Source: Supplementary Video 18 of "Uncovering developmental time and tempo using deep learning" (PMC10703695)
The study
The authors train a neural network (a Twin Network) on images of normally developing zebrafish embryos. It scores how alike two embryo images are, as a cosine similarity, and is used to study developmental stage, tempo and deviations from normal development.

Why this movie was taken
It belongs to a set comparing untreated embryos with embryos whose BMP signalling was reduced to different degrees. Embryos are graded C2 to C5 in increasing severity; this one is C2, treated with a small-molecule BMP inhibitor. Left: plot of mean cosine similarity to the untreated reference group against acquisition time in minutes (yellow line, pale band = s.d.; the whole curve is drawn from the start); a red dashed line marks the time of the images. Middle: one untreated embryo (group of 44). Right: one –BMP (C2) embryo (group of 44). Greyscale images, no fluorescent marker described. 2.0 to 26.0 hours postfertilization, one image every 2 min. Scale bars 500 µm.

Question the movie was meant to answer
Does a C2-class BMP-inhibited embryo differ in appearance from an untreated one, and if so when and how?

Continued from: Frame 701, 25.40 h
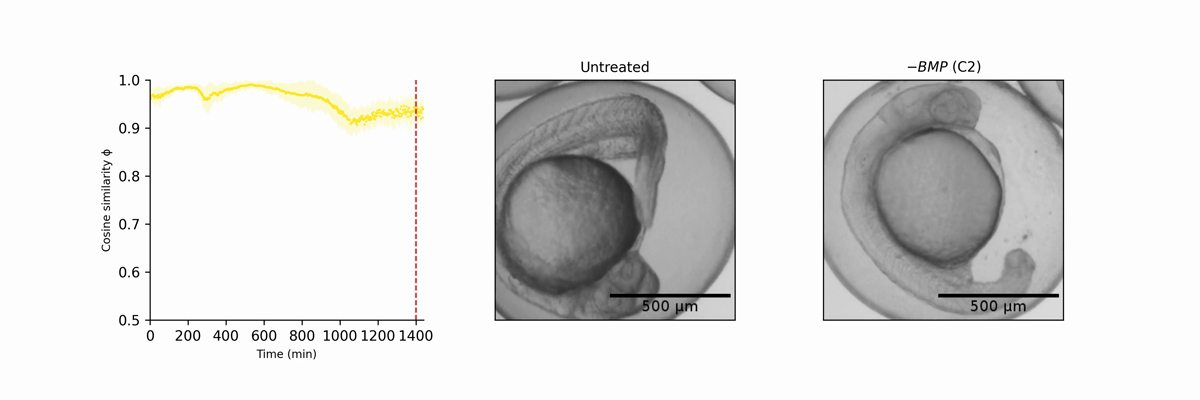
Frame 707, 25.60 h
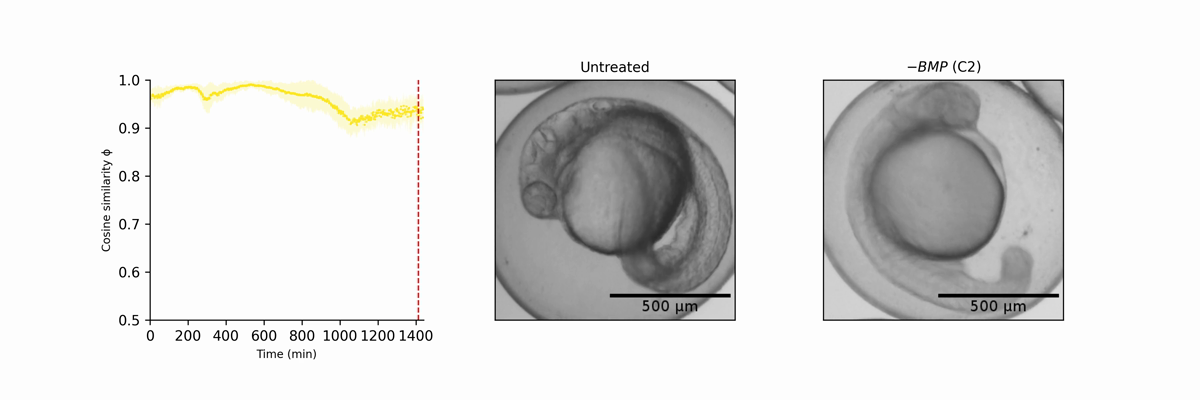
The untreated embryo keeps coiling and spinning inside its chorion, probably driven by one-sided trunk contractions. Between 25.40 and 25.47 h its folded tail opens into a straighter rod reaching toward the head. The body then turns by roughly a quarter circle within the next 2-min step, and further by 25.60 h, still showing the same head-to-tail direction round the yolk. By then the tail curls beneath the yolk, and a slight roll exposes the folded brain ventricles. A small oval with dark grains lies well behind the eye at 25.60 h, supporting the earlier identification of the ear vesicle.

The BMP-inhibited tail tip briefly twists into a broader hook at 25.47 h and returns to its upturned shape by 25.50 h, so muscle still moves it about a fixed bend. Head and trunk hold their positions; their softer detail at 25.60 h is probably defocus, not tissue change. The yolk still lacks a visible extension. Group similarity stays near 0.93, so the mild, mainly posterior defect persists.

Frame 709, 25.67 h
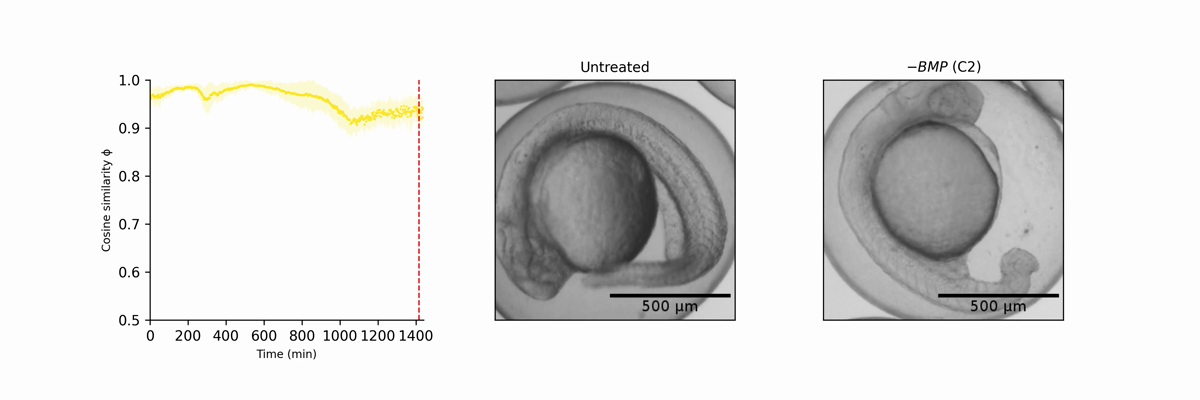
The untreated embryo makes another fast turn, probably driven by a trunk contraction, then rests. Between 25.60 and 25.63 h, its head swings further round the yolk and rolls into a more oblique view, so the brain ventricles no longer show clearly. Over the same step, its tail opens from a curl beneath the yolk into a straight rod reaching toward the head, bent sharply just beyond the end of the yolk extension. It holds this pose to 25.67 h, with chevron somites clear at the bend, so this flexed posture may be partly how a long tail fits inside the chorion, not only active contraction.

The BMP-inhibited embryo comes back into sharp focus with the same head, trunk and round yolk, confirming that the softness at 25.60 h was optical. Its tail again ends in a short, upturned kink with a slightly altered tip, probably from a small twist. Still no yolk extension is visible, and group similarity stays near 0.93.

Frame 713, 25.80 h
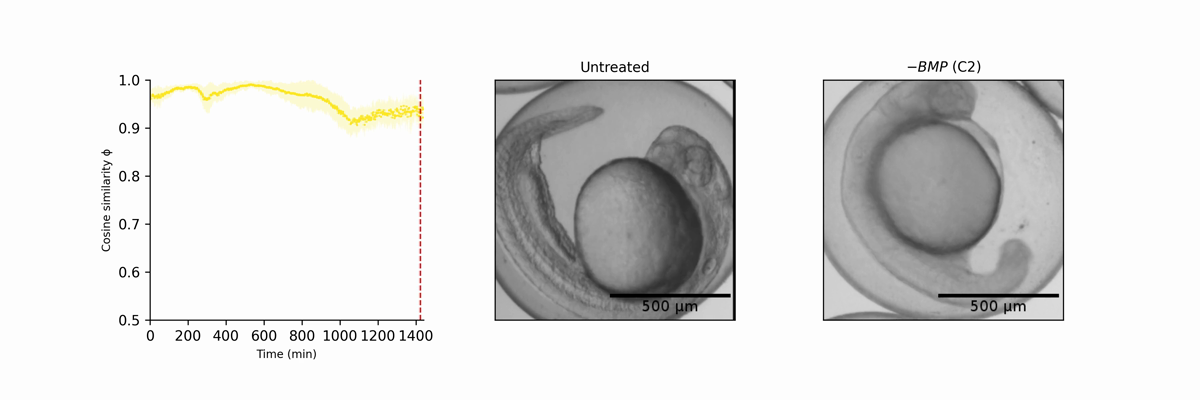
The untreated embryo spins further inside its chorion, probably through fresh trunk contractions, then rests. By 25.73 h its folded tail has partly opened, exposing the finger-like yolk extension. Within the next 2-min step the body turns by more than a quarter circle, still with head and tail running the same way round the yolk, and it nearly holds that pose to 25.80 h. The tail still bends just beyond the yolk extension after the spin, supporting a partly packed posture, but the bend's changing angle shows that movement adjusts it. Eye, brain swellings and the grain-containing ear vesicle are all clear at 25.77 h.

The BMP-inhibited embryo is unchanged to 25.73 h; then its tail goes from a kinked, narrow-necked shape to a broader hook, as at 25.47 h, so it has probably twisted again. The simultaneous softening of head and trunk is defocus and may smooth the kink. Its yolk still lacks a visible extension, and group similarity stays near 0.93.

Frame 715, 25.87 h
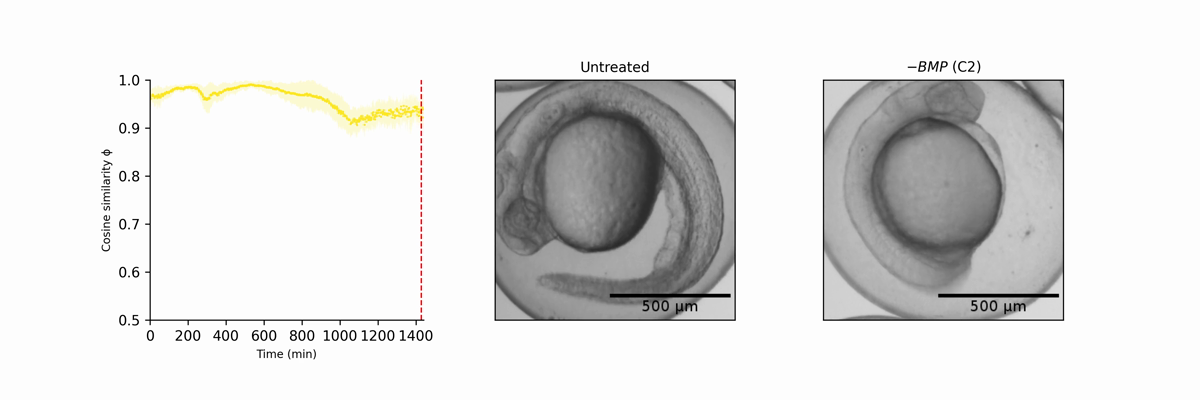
The untreated embryo spins again inside its chorion, probably through renewed trunk contractions: its body turns by nearly half a circle in 4 min, with head and tail still running the same way round the yolk. The tail again bends where the yolk extension ends and lies along the chorion, supporting the idea that its posture is partly packing of a long tail. The finger-like yolk extension is clear in this view. The ear vesicle holds two dark grains, as expected for paired otoliths, the mineralized bodies that later serve balance and hearing.

The BMP-inhibited embryo keeps its head and round yolk in place, but its hook has disappeared, leaving a short, blurred lump against the yolk. The tail has probably bent sideways, behind or toward us, as at 23.93 and 24.23 h; this is pose, not tissue loss. Its muscle can therefore still swing the tail strongly without turning the body. Group similarity stays near 0.93.

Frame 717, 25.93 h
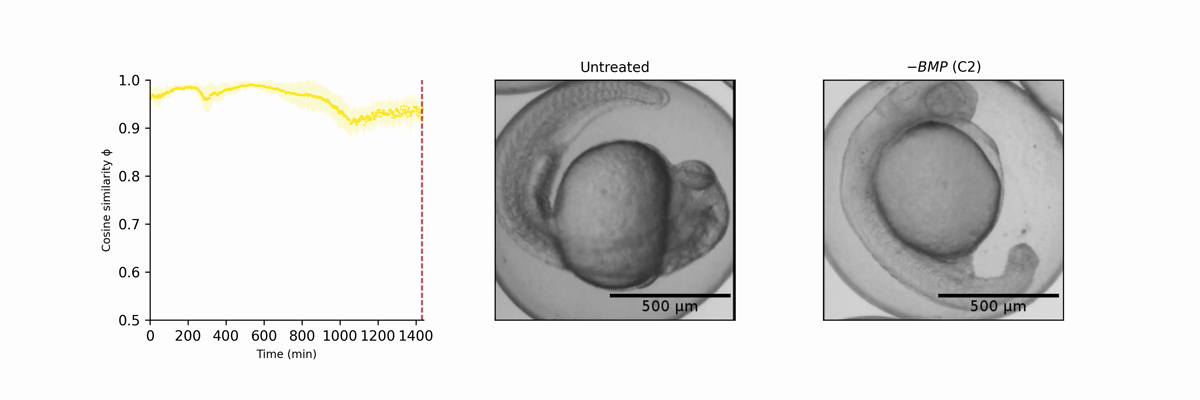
The untreated embryo spins about half a circle in one 2-min step, probably through trunk contraction, then rests to 25.93 h. It also rolls, so the head appears obliquely with the eye at its edge and a brain ventricle in view, while head and tail still run the same way round the yolk. A thin translucent rim again shows around the tail tip and along its ventral side, as it did near 20.5 h; this is probably the median fin fold, an epidermal fold that supports the later fin.

The BMP-inhibited tail swings back into view as a short stalk ending in an upturned knob, confirming that its disappearance at 25.87 h was sideways bending. Head, trunk and round yolk stay in place. In other work, even the mildest class of dorsalized embryo lacks the ventral tail fin (PMC5733366), so a C2 embryo should lose at least that. No comparable ventral rim is clear here, which fits, though the pale tail end seen in earlier views could include some fin fold, and a thin fold could be missed. Group similarity remains near 0.93.

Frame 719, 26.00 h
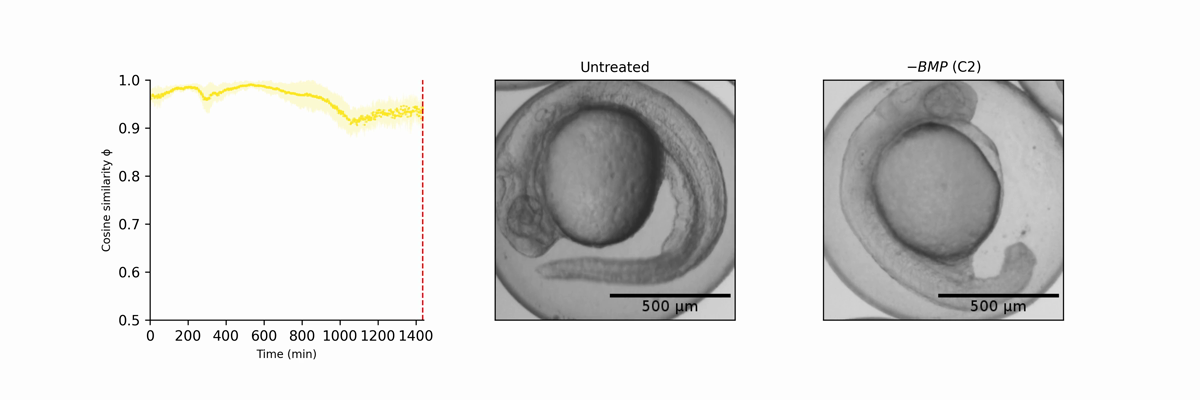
The untreated embryo spins about half a circle inside its chorion between 25.93 and 26.00 h, probably through trunk contraction, and rolls back to a side view with head and tail running the same way round the yolk. The ear vesicle is clear behind the eye again. The yolk extension lies on the inside of the body's curve with a crinkled ventral edge, probably because bending compresses it. Paired blocks flank the tail's midline, so the tail has probably twisted to show its back or belly; that would hide the fin fold seen edge-on at 25.93 h.

The BMP-inhibited embryo does not visibly move, keeping its upturned knob and round yolk. Its head and trunk point almost exactly as they did at 23.19 h.

The movie ends with group similarity near 0.93–0.94. This embryo began to over-elongate soon after 11 h, had a projecting tail by 12–14 h, and the C2 group differed most at about 19.5–20 h. Its head, eye, ear vesicle and somites formed, but its tail stayed short and hooked with no visible yolk extension, as expected if mild BMP loss mainly depletes ventral tail tissue.

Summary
The early zebrafish embryo divides on maternal supplies, then its cells spread over the yolk and signals assign their fates. In other work, BMP, high ventrally, specifies ventral tissues, including those of the tail. Both embryos cleave at 2 h, form a smooth blastoderm by 5 h, gastrulate with a probable germ ring from 6.2–6.75 h, and show a body axis by about 11 h. The BMP-inhibited embryo runs slightly late at first, then departs in form: it over-elongates from about 11 h, its tail pushes off the yolk at 12–14 h, bends back by 17 h, hooks by 20 h and twists out of plane after about 22.4 h. Its somites still form, visible from about 14.4 h, as do its head, eye and ear vesicle. The untreated embryo meanwhile makes a finger-like yolk extension (18.5–19.5 h) and a long, tapering tail. By 26 h the inhibited tail is short and kinked beside a round yolk. Both embryos begin abrupt movements, probably by muscle contraction: the untreated from about 19.6–20.4 h, the inhibited one from about 21.3 h. Partial BMP loss therefore appears to spare segmentation and head formation while disturbing the ventral and posterior body.

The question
Yes: this C2 embryo differs visibly, first in an outline that keeps lengthening after 11 h (about 1.5 times as long as wide just before 12 h, against 1.1 untreated), then in its projecting tail at 12–14 h, clearly by 17.04 h, and still at 26.00 h, with a short, hooked tail and no visible yolk extension. Fifteen untreated siblings in a companion movie show neither the elongation nor the early free tail. Group similarity peaks near 0.99 around 11 h, slides to about 0.96 by 17 h, and reaches a minimum near 0.91 around 19.5–20 h, so the timing holds beyond this pair. The brief dip near 7 h more likely reflects a timing mismatch. The answer is clear for whether and when, but only partial for how: one embryo per group is shown, pose varies, and no fate marker confirms loss of ventral tissue.

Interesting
First, the untreated embryo spins repeatedly from about 20.4 h, whereas the inhibited embryo makes only two clear whole-body turns (by 22.99 and 23.19 h), then keeps its head and trunk almost fixed to 26 h while its tail moves. That is later than its half-hour lag in gastrulation would predict. A short tail may lack leverage, or coiling may be weaker. Confidence is low, from one pair. High-speed imaging of dechorionated embryos, counting coils and bend angles, would separate these.

Second, the inhibited yolk never visibly forms an extension. Ventral posterior tissue may be needed to constrict it. I am fairly sure of the absence here, less of the cause. Timed BMP inhibition with ventral and epidermal markers, or grafts of normal ventral cells, could test it.

Third, group similarity recovers from 0.91 to about 0.93–0.94 although this tail is not rescued. Shared head features may raise it, or pose scatter among moving reference embryos may blur the comparison. Confidence is low. Scoring anaesthetized, orientation-matched embryos, and head and tail separately, would tell.

